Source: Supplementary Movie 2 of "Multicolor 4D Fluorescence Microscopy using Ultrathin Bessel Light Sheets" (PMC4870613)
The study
The authors build a light-sheet microscope in which a line-shaped beam and a ring-shaped mask make very thin sheets of light of any colour, and test it on beads, fixed cells and live cells.

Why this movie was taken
It is the live, two-colour test of the method, using endocytosis in cultured tobacco BY-2 cells. The cells are transgenic for AtSCAMP3-GFP (green), a fusion protein used to mark clathrin-coated endocytic vesicles. FM 4-64 (red), a dye that labels the plasma membrane and the endocytic vesicles derived from it, was added a few minutes before imaging. Left column: GFP; middle: FM 4-64; right: merge. The large upper panels are Z projections and the strips below are Y projections of the same volume. Each volume has 50 two-colour slices over about 20 µm, one volume per second; the printed clock runs from 00:00 to 01:39 (min:sec). Scale bars 5 µm.

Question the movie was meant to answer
Where in the live cell are the green and red signals in three dimensions, how do they lie relative to each other, and how, if at all, does their distribution change from second to second?

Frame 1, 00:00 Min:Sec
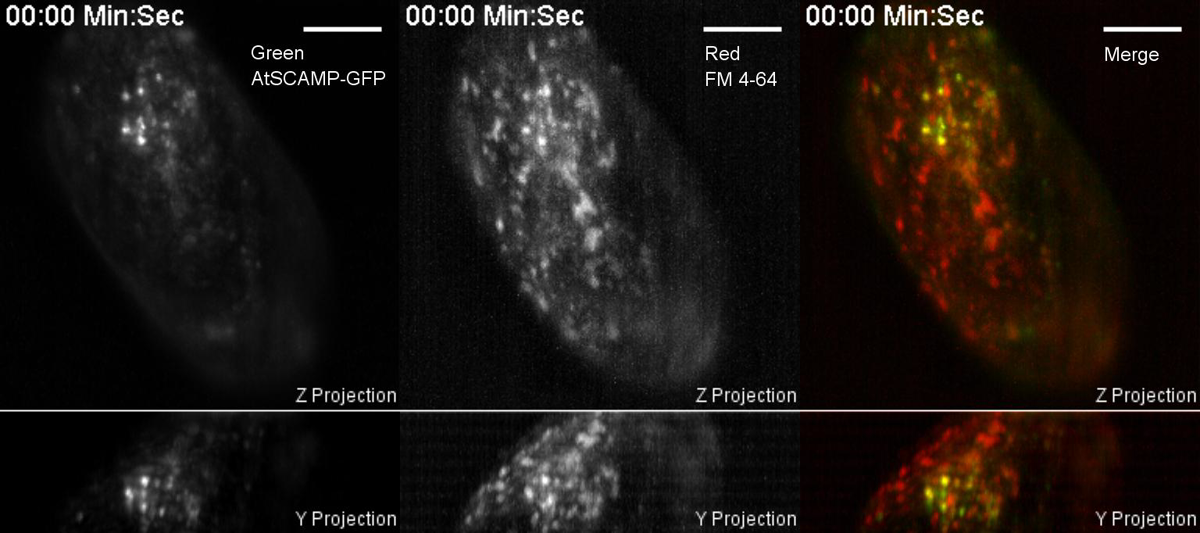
A tobacco BY-2 cell is taking plasma membrane into its interior, and the two markers label different parts of that route. FM 4-64 inserts into the outer leaflet of the plasma membrane and cannot readily cross it, so internal dye normally means membrane has been endocytosed. In other plant-cell work, clathrin-coated vesicles carry such membrane to the trans-Golgi network, which serves as the early endosome, and the dye later moves on to multivesicular bodies and the vacuolar membrane. SCAMP proteins span the membrane and cycle between the plasma membrane and these early compartments. Actin and myosin usually move the organelles, so volumes taken each second can test whether the two markers travel together.

Uptake is already well under way: FM 4-64 fills many separate bodies and some larger clumps along the cell, while the plasma membrane outline is faint. AtSCAMP3-GFP is far more restricted, brightest in a cluster toward one end. Several of its puncta also carry FM 4-64, and the Y projection places this cluster inward of dye-only bodies along the cell's sloping edge. The double-labelled puncta are probably early endosomes or vesicle clusters, since single coated vesicles are below resolution; the dye-only bodies may be other endocytic stages. The dimmer far side may partly reflect light lost in the cell.

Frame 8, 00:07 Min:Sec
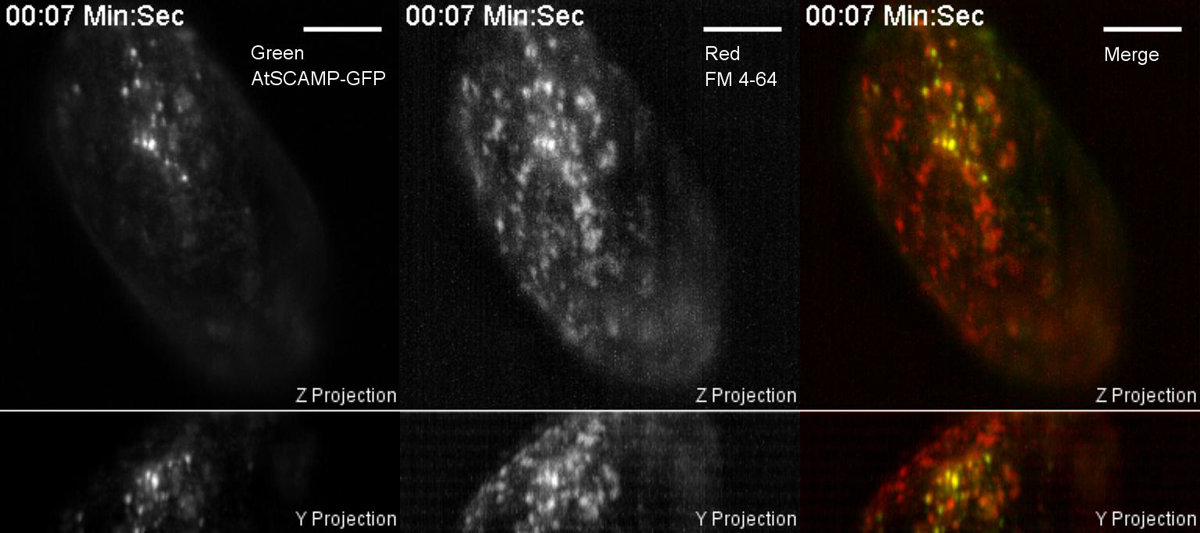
The cell is moving its AtSCAMP3-GFP compartments as a mobile group, while most of the FM 4-64-only bodies hardly move. Over the first few seconds the brightest GFP puncta draw together and shift about a micron toward the middle of the cell. Then some string out into a short chain, whose leading punctum appears to cover about 0.9 µm and then 1.7 µm in successive seconds. Many of the bright puncta carry FM 4-64 with them, so the overlap survives movement. That strengthens the early-endosome reading, because a chance overlap in projection would tend to come apart.

The large dye clumps just beyond the chain keep their places, so the whole cytoplasm is not drifting. Such directed, selective motion at this speed fits myosin carrying organelles along actin; in Arabidopsis, acto-myosin inhibitors slow or stop trans-Golgi-network vesicles (PMC4180857). Local streaming in a cytoplasmic strand could look similar. The chain follows the border of a dye-poor region, probably the nucleus or a vacuole. The immobile clumps may be tethered or later compartments; no new uptake is evident.

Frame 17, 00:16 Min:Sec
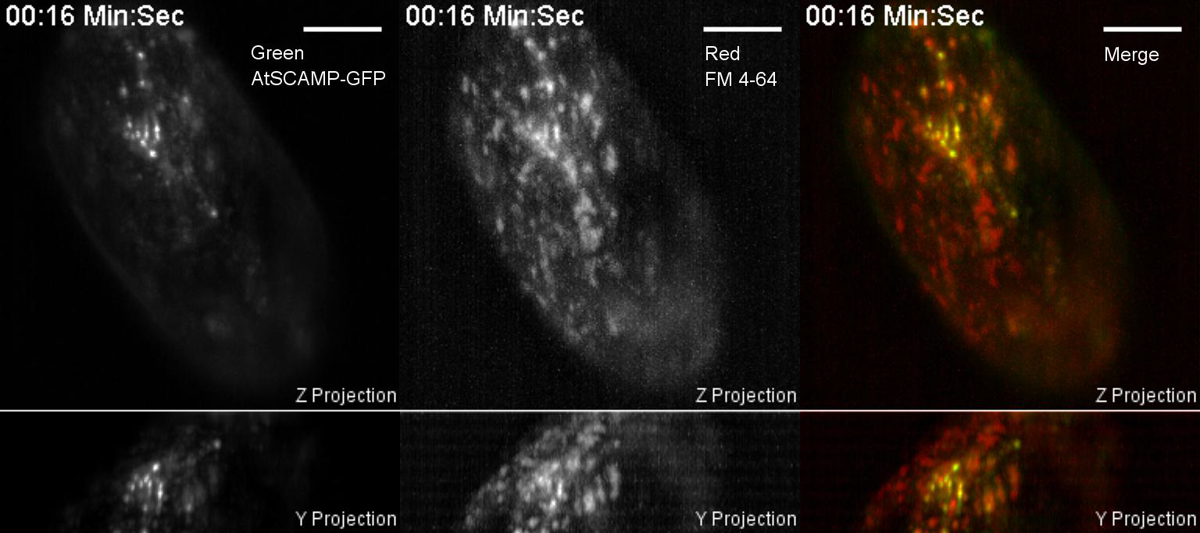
The cell is now moving its AtSCAMP3-GFP compartments in relays, gathering some while sending others on. A file of puncta carrying both markers forms from the near flank of the cell toward the main cluster at about 00:12 to 00:13, then shortens as its members bunch into a compact group by 00:16. FM 4-64 shows the same file and the same bunching, further evidence that both markers sit on the same moving compartments.

Other puncta continue along the earlier chain's path. One appears to wait until 00:11, covers about 3 µm in bursts of up to 1.4 µm per second, and stops at 00:15; it then lies about 3 µm beyond the chain's former tip, at a different depth from the cluster in the Y projection. Repeated use of one route favours a persistent track, probably actin bundles in a cytoplasmic strand, with the cluster perhaps at a junction. This outlying punctum is dimmer in both markers but carries FM 4-64 in about the usual proportion to its SCAMP3, so it has probably received endocytosed membrane too. The large dye-only clumps still hold their places, and neither marker's overall distribution has clearly shifted.

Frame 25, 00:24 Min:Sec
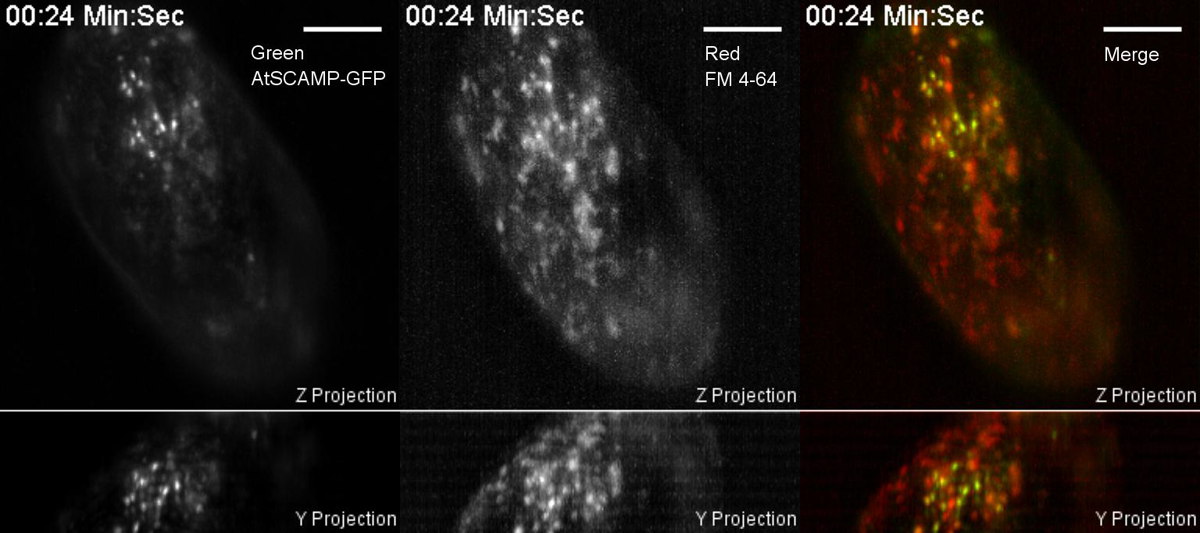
The cell is now breaking up the SCAMP3 cluster it had gathered, so the cluster looks like a temporary meeting point rather than a fixed organelle. The puncta stay bunched until about 00:19, draw out into a file along the cell's long axis at 00:20 to 00:21, and by 00:24 lie in looser groups, one nearer the cell end. FM 4-64 follows much of this regrouping, so both markers still appear to share the moving compartments.

The outlying punctum continues along the border of the dye-poor region at roughly 0.3 to 1 µm per second, slower than the earlier chain, then stops by 00:22 and holds its place to 00:24. Its neighbours do not keep pace. Uneven, individual movement favours myosin stepping on actin, with pauses or track changes, over uniform streaming, though local flow may contribute. The punctum keeps a faint FM 4-64 signal through the run, so it still looks like an endocytic compartment, only a small or deep one. The large dye-only clumps stay put.

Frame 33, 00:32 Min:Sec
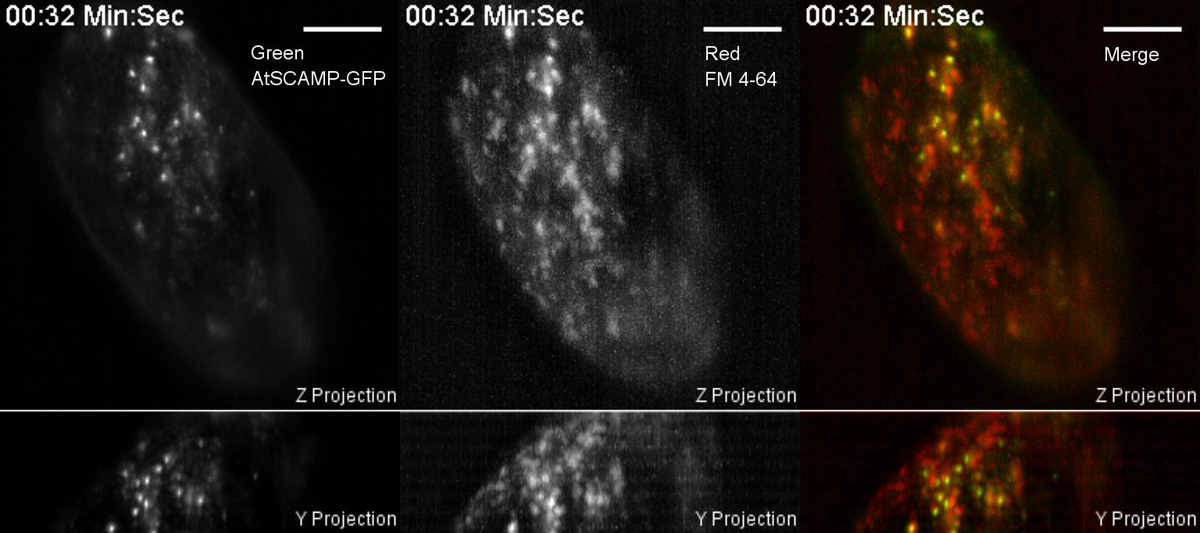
The cell is now spreading its SCAMP3 compartments along diverging routes, and traffic runs both ways along the long axis. A short file of double-labelled puncta appears to back toward the near cell end by about 2 µm in 8 seconds, while another punctum moves toward the large dye clump, waits beside it from about 00:27 to 00:31, then edges forward. Others gather on the opposite flank from 00:25, and the Y projection now shows two side-by-side groups. Opposite travel within a few micrometres is hard to explain by one uniform stream; it fits separate myosin-driven runs on differently oriented actin bundles, or neighbouring strands flowing in opposite directions.

FM 4-64 still accompanies most of these puncta. The large clump keeps its place but loosens in outline, and no fusion with it is evident. The outlying punctum stays halted to 00:25, then dims sharply as a faint spot moves on, about 1.3 µm farther toward the far end by 00:27. It has probably resumed its run while leaving the best-imaged depth.

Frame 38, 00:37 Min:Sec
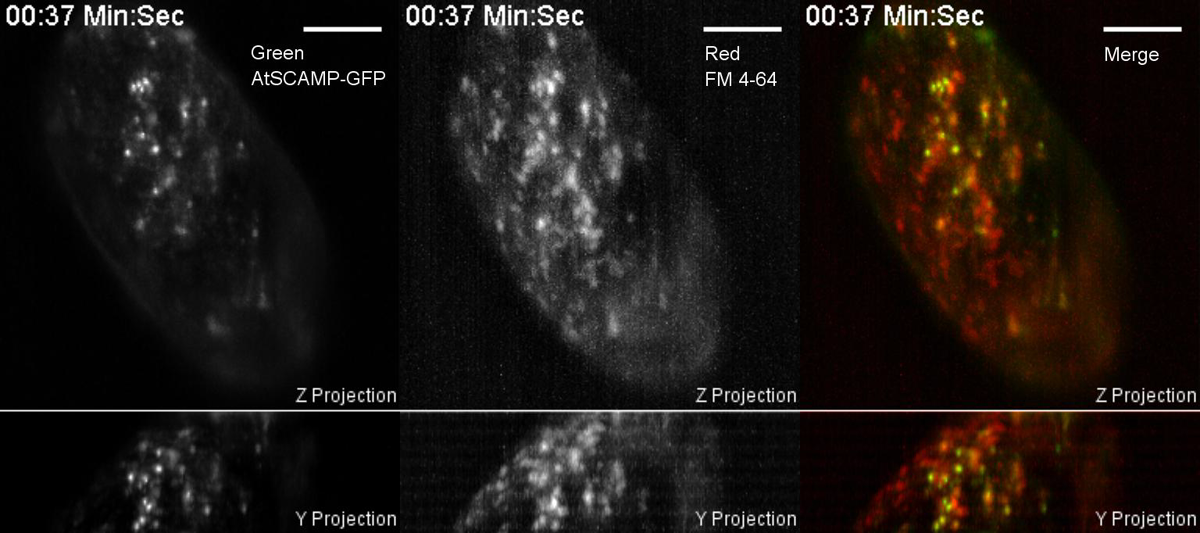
The cell is regathering SCAMP3 compartments nearer the adjacent cell end, so clustering and dispersal alternate within tens of seconds. One punctum climbs about 2 µm, slowly at first and then at roughly 0.6 µm per second from 00:34, with another behind it. By 00:37 several lie in a tight group, still beside or over FM 4-64. Two bright neighbours barely move, and the punctum by the large dye clump edges about 1 µm the opposite way. Such selective starts fit compartments engaging myosin and actin individually; the stationary ones are probably tethered or between runs.

In the dye-poor region, a SCAMP3 punctum with little visible FM 4-64 jumps about 1.6 µm toward the far end in one second, then creeps. It is probably not the outlier lost earlier, because it starts well behind the place where that one faded, so at least two compartments seem to have used this border. Far-end bodies also become clearer in both channels; the streaks there could be optical, so they are weak evidence for strands. The large dye clumps stay put.

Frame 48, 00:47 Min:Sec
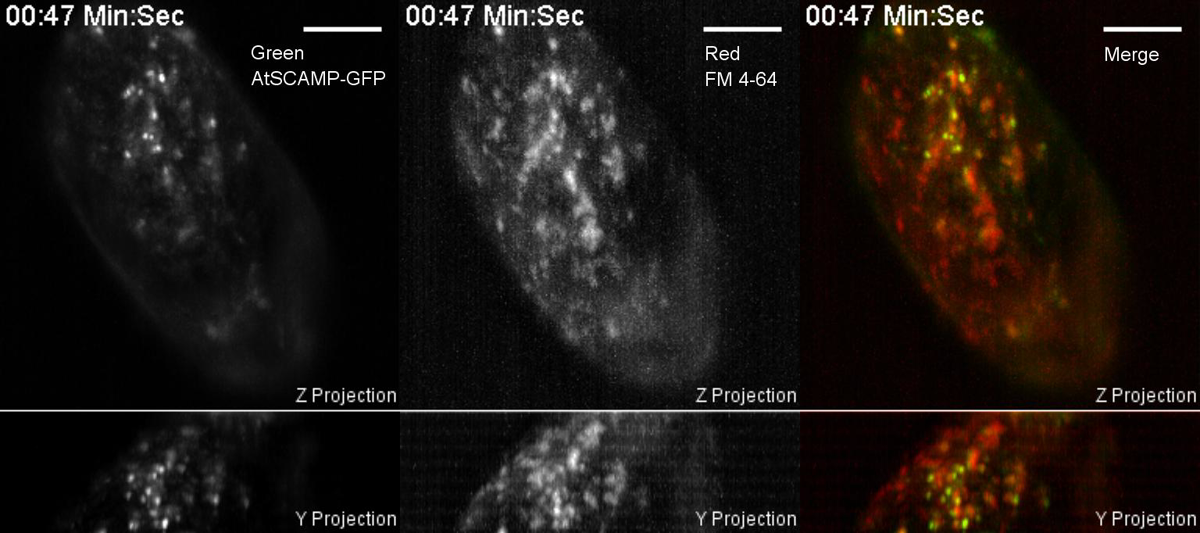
The cell holds its regathered SCAMP3 group near the adjacent end until about 00:40, then disperses it again. The group stretches into a file by 00:44; one punctum runs toward the cell end at roughly 0.8 µm per second to 00:45, and by 00:47 the file has opened into looser, branching groups. Two bright puncta nearby keep their places for the full ten seconds, so a compartment can stay parked while its neighbours travel. That fits individual tethering and motor engagement, not bulk flow. FM 4-64 still accompanies most of them.

The large dye clump has become a more continuous bar about 4–5 µm long, pointing toward the SCAMP3 area, with a double-labelled punctum at its tip. The dye bodies probably line up in a cytoplasmic strand or against a vacuole; fusion cannot be told from crowding. In the dye-poor region, several faint, largely dye-free SCAMP3 puncta form a row by 00:40, then fade, which suggests brief passage along the earlier route.

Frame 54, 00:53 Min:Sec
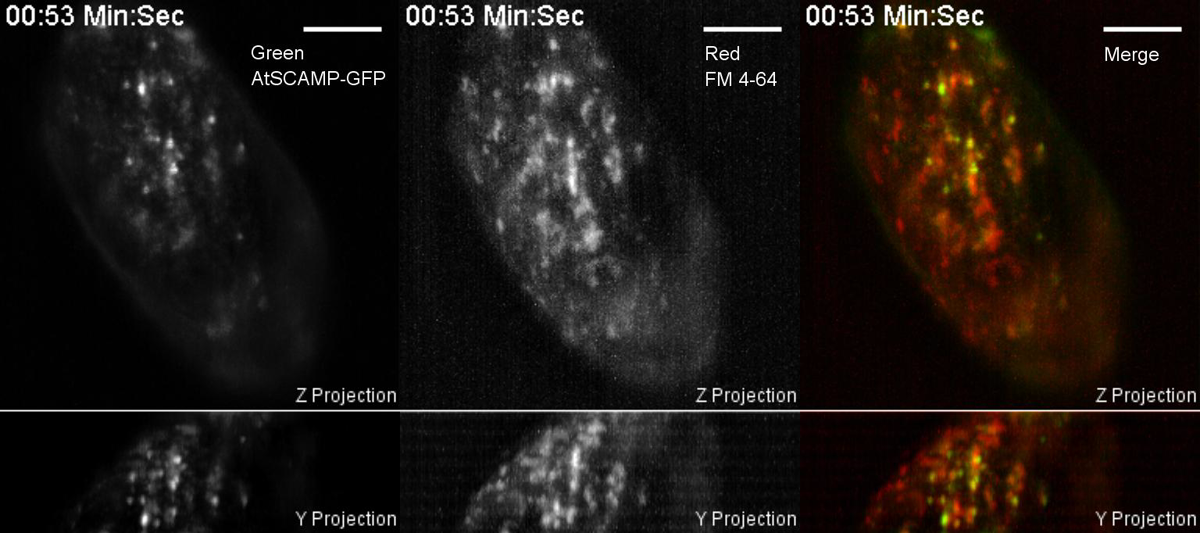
The cell is now feeding SCAMP3 compartments from the dispersed group into the dye-rich bar, so the two populations meet along one line. Double-labelled puncta pull away from the looser branch and move toward the bar; the clearest covers about 2 µm between 00:47 and 00:51, roughly 0.5 µm per second, then stops near its tip. By 00:53 these arrivals and the bar's front part form a straighter rod along the cell's long axis, while the large clump behind hardly moves. This supports a shared track, probably an actin bundle in a cytoplasmic strand. SCAMP3 and FM 4-64 stay beaded along the rod, so this looks like queuing; fusion or cargo transfer is not shown.

Nearer the adjacent cell end, a bright SCAMP3 punctum with little FM 4-64 of its own stays almost parked from about 00:49, as do others on the far flank, again against bulk flow. Beyond the clump, an arch of FM 4-64 that has kept its place since the start now closes nearly into a small loop. Such persistence suggests membrane around a small vacuole, or tethered bodies, more than a passing alignment.

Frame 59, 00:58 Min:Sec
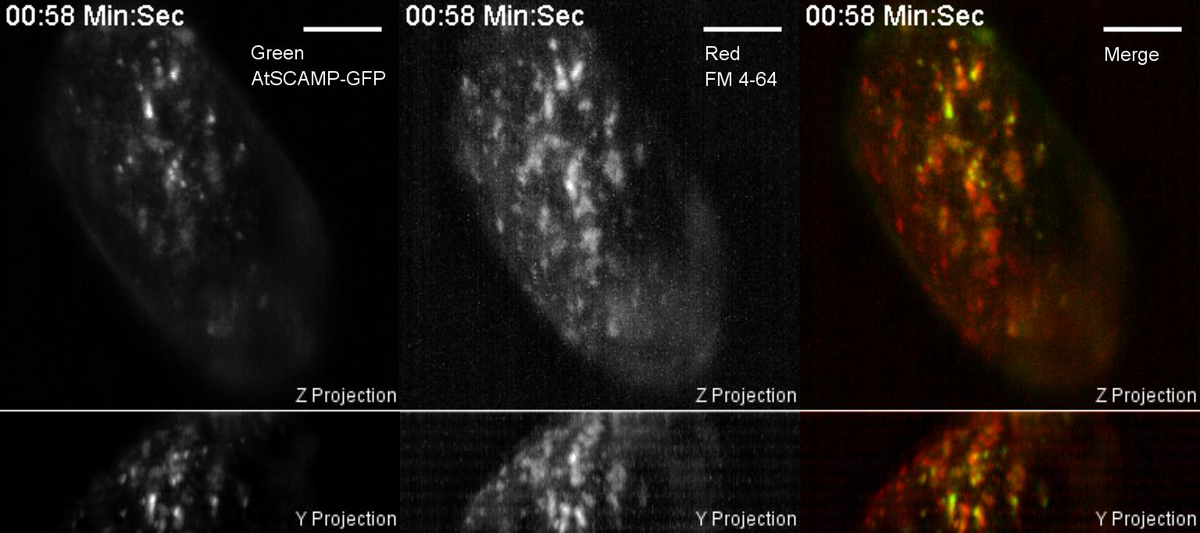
The cell is now breaking up the rod it had just assembled, so this too was a brief alignment of separate compartments rather than a fused structure. FM 4-64 loses the straight line within a second or two. The double-labelled puncta at its front bunch back toward the large, stationary dye clump, and a few small SCAMP3 puncta lie off to the dye-poor side by 00:58. The track may well persist while its traffic changes.

The bright SCAMP3 punctum that had been almost parked near the adjacent cell end now creeps inward at about 0.3 µm per second. A compact FM 4-64 body coincides with it from 00:55, where it had shown little dye before, and the punctum looks elongated by 00:58, so two compartments are probably in contact. Another double-labelled punctum comes in from nearer that end, while the arch of dye bodies there opens into two short rows. Flank puncta stay put, which again suggests individual motor engagement.

The FM 4-64 arch beyond the clump blurs and weakens by about 00:58, after nearly a minute in place. Its bodies may have moved or changed depth; the movie does not show which.

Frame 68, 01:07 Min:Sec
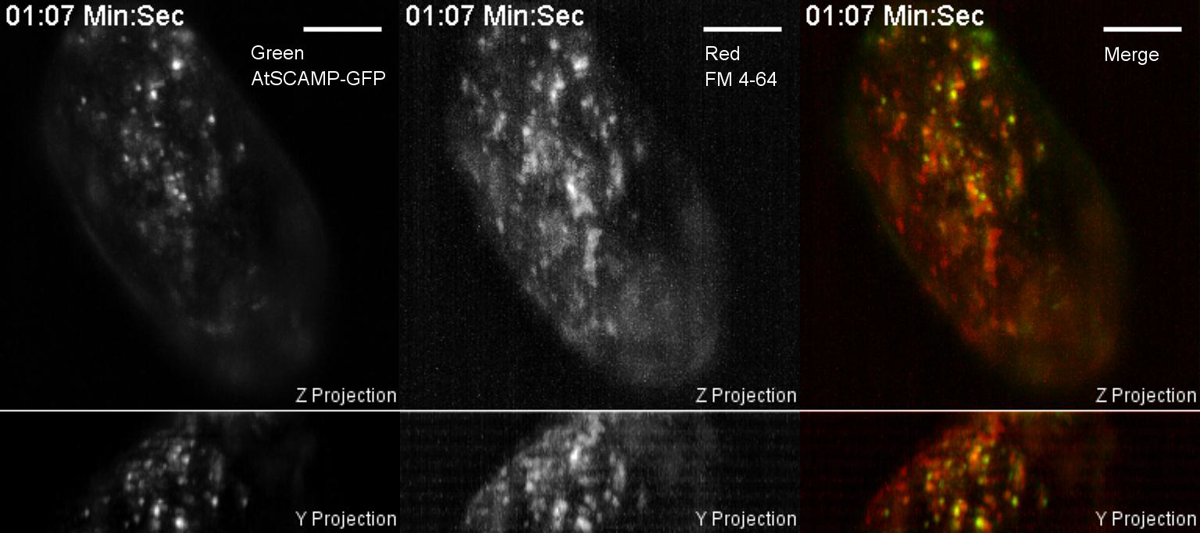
The cell now separates two compartments that had been travelling together, which supports the earlier guess that the elongated SCAMP3 punctum was two bodies in contact. The pair barely advances until 01:02, then resolves by 01:04. One member carries both markers and appears to step back about 1.3 µm toward the adjacent cell end between 01:04 and 01:05. The other, with less FM 4-64, creeps inward at 0.2 to 0.3 µm per second and then at about 0.6, leaving them nearly 2 µm apart by 01:07. Departure in opposite directions fits two independent motor attachments. Their unequal dye argues against free membrane mixing while they touched, although fission of one uneven compartment cannot be excluded.

Ahead of them, double-labelled puncta form a file toward the dye clump by 01:01 to 01:02, again suggesting a reused track. By 01:06 some curve briefly toward the flank, as if a side route branches there; by 01:07 they lie more scattered. Beyond the clump, dye-rich bodies align into a straight bar about 3 µm long that persists from 01:01, with only faint SCAMP3. Flank puncta remain parked, so traffic is still selective.

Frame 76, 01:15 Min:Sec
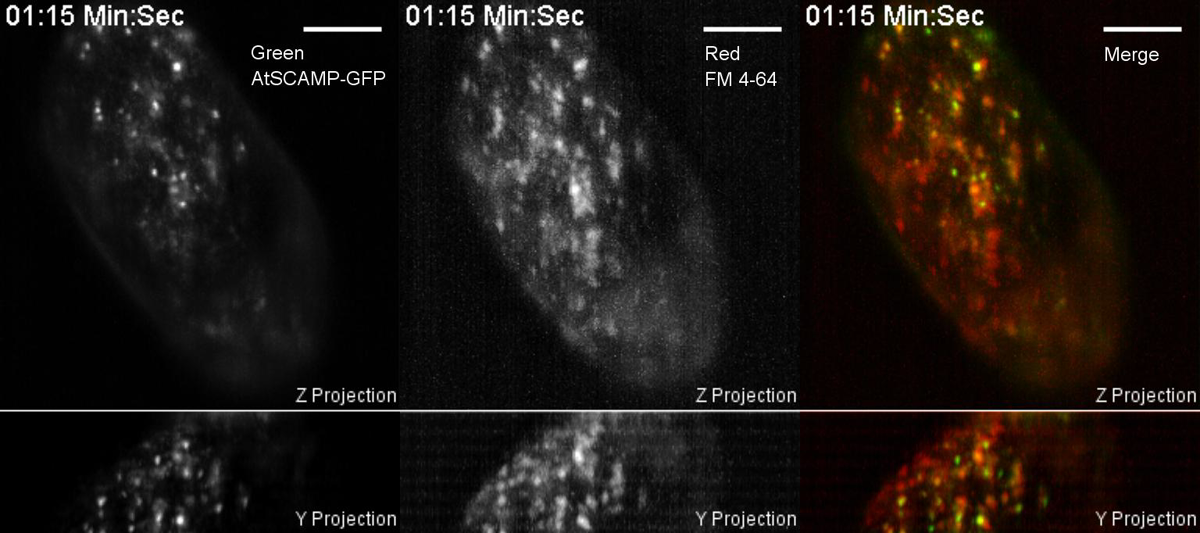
The cell speeds up one SCAMP3 compartment and sends it to the large dye clump, where it touches dye-rich bodies without visibly merging. This is probably the dye-poor partner from the separated pair: it had been creeping, then covers over 3 µm in 3 seconds, with its fastest steps about 1.3 µm in one second. Along this run it carries far less FM 4-64 for its SCAMP3 than most puncta, so it really is dye-poor. It joins the head of the clump, where double-labelled puncta and dye have lined up into a short rod from 01:10 to 01:12. By 01:14 a similar dye-poor punctum sits about 1 µm to the side and stays there, while a bright punctum still remains at the head. If the outer one is the same body, a few seconds of contact brought no obvious dye gain, but the exchange was not followed between frames. The switch from creep to run suggests renewed myosin engagement.

FM 4-64 bodies also form a bent line leading into this spot by 01:10, perhaps marking converging strands, and it scatters by 01:14. The straight dye bar beyond the clump persists but broadens. On the near flank, two SCAMP3 puncta now pair along a dye-rich body; far-flank puncta remain parked.

